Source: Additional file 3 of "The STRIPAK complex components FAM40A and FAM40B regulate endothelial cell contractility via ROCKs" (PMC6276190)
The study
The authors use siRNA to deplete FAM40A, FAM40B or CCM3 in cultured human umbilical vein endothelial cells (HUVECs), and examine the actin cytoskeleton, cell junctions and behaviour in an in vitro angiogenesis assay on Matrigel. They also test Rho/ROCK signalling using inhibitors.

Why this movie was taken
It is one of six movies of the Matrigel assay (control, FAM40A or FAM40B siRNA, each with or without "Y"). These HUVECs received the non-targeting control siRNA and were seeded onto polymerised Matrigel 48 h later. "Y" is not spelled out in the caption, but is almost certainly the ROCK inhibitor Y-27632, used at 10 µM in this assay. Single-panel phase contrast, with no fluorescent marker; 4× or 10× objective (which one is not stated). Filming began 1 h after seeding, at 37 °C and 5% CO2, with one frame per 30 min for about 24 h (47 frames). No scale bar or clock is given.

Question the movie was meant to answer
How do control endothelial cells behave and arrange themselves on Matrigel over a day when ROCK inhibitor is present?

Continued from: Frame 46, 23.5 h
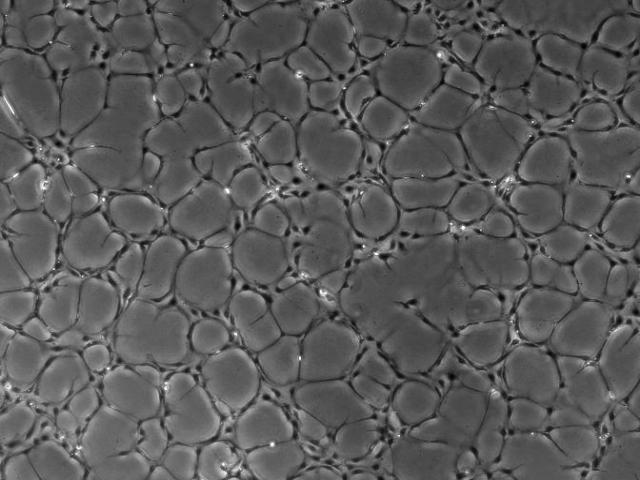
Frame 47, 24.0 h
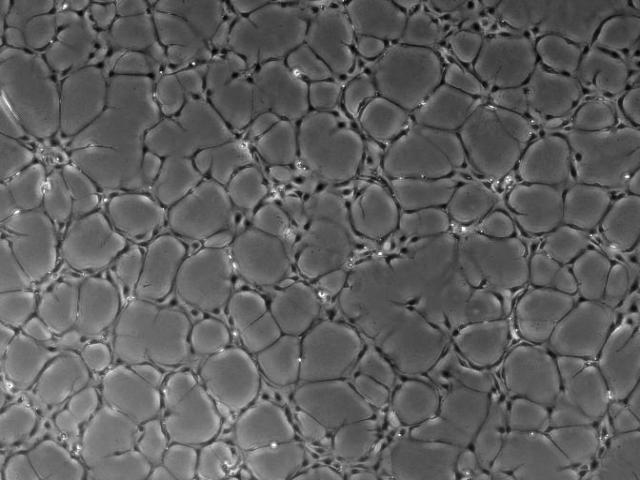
The endothelial cells end the day still probing from a largely stable network. In the close-up, the hooked process projecting into the upper mesh withdraws into its flank, leaving an angular margin. Below, the rebuilt partition persists as a cord. In the broad mesh, the floor's rise becomes a longer, pointed process while the roof process stays short, so the possible new partition remains unfinished. A thin strand also separates off a small corner mesh just beneath that floor more completely.

Probably, Rac/Arp2/3-driven protrusions still search, and those that gain no firm anchorage are withdrawn by residual myosin pull or lost adhesion despite presumed ROCK inhibition. Some searches succeed: the outermost cell of the stranded group has moved closer to the node and its process still runs into it, so that group now hangs from the network by a bridge that has lasted at least half an hour.

Most large rings keep their shapes. Control cells can therefore build and maintain a network in the presumed presence of Y-27632, but it is a different one: control cells filmed without Y at this age enclose fewer and larger spaces, with straighter, phase-bright cords that look thicker and more drawn together, as expected if ROCK-driven pull normally coarsens the network.

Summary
HUVECs build a network by gripping the basement-membrane gel, probing with actin-rich protrusions, crawling along contacts and keeping the links that hold. At 1 h most were rounded and separate. By 2.5 h spindle-shaped and branched cells had joined into chains, partly following where they landed. From 4 to 9 h links broke and re-formed as chains bent into the first meshes, though many cells stayed spiky and free-ended. By 15.5 h much of the population shared connected meshes, and isolated groups were still being recruited. By 21 h smooth cords enclosed rounded spaces across most of the field. Most larger meshes persisted to 24 h, while thin partitions and free ends kept changing. Two long-stranded cells were joined by a third that had left the network, and by the end this group was bridged to a node. Cells also divided while the network formed.

Protrusion is probably Rac- and Arp2/3-driven. Retracting ends and rounded margins suggest residual tension, perhaps from myosin activated by MLCK or MRCK, but crawling and adhesion could contribute. Neither force nor signalling was measured.

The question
The movie clearly shows that control cells, presumably in Y-27632, self-organise: separate cells at 1 h, branched chains and early meshes at 9 h, a connected but gapped network at 15.5 h, and an extensive network at 21 and 24 h. The paper's untreated control movie shows what probably changed. Both start as separate cells with similar numbers of open spaces (about 120). Without Y, cells gather sooner into clusters and cords: at 9 h the largest connected piece holds roughly 70% of the traced network, against 15% with Y. By 24 h the untreated network has coarsened to about 76 spaces, 13 of them large, joined by straight, phase-bright cords, whereas with Y about 110 smaller spaces remain, one of them large, edged by curved, flatter cords. Spiky cells occur in both early on, so they are not a sign of inhibition. The simplest reading is that ROCK-driven pull speeds gathering and enlarges the spaces, while the ability to form cords and meshes needs little of it. This rests on one field per condition. Cell density was not matched exactly, the inhibitor's identity and activity are not confirmed here, and Y-27632 can act beyond ROCK (in keratinocytes, PMC10508688).

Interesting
1. The inhibitor seems to hold back coarsening rather than prevent collapse, since the untreated control network also survives to 24 h. The same contrast appears in the other pairs: from 4 to 24 h, open spaces fall from about 88 to 35 in FAM40B-depleted cells but from 111 to 104 with Y, and from 103 to 69 in FAM40A-depleted cells but from 111 to 98 with Y. In carcinoma cells on Matrigel, Y-27632 and blebbistatin likewise slow hole expansion (PMC6834294). Confidence: moderate; the depleted cells with Y also began with more attached cells. Test: match density, track spaces beyond 24 h, add washout and blebbistatin, and follow beads in the gel.

2. Spaces were subdivided late by cells reaching across them, and failed links could be rebuilt nearby, as at 22.0–23.5 h. Thin bridges sometimes outlasted thicker ones. In other Matrigel recordings, narrow links only broke and let holes merge, with no sprouting (PMC6834294), so low contractility may tip the balance toward bridging. Confidence: high for the behaviour, low for the mechanism. Test: image VE-cadherin, F-actin and embedded beads every few minutes, and cut cords by laser to compare recoil.

3. Cells divide within cords and mesh walls. About a dozen times a dark cell rounded up bright and was replaced within an hour or so by a touching pair, and at 23.0–23.5 h two neighbours became four. Daughters re-spread quickly, so division need not break a cord, and presumed ROCK inhibition does not visibly stop cells separating. Confidence: high that divisions occur, low that every one is complete, since half-hour sampling hides the furrow. Test: use H2B-labelled HUVECs with a membrane label at short intervals, with and without Y-27632.

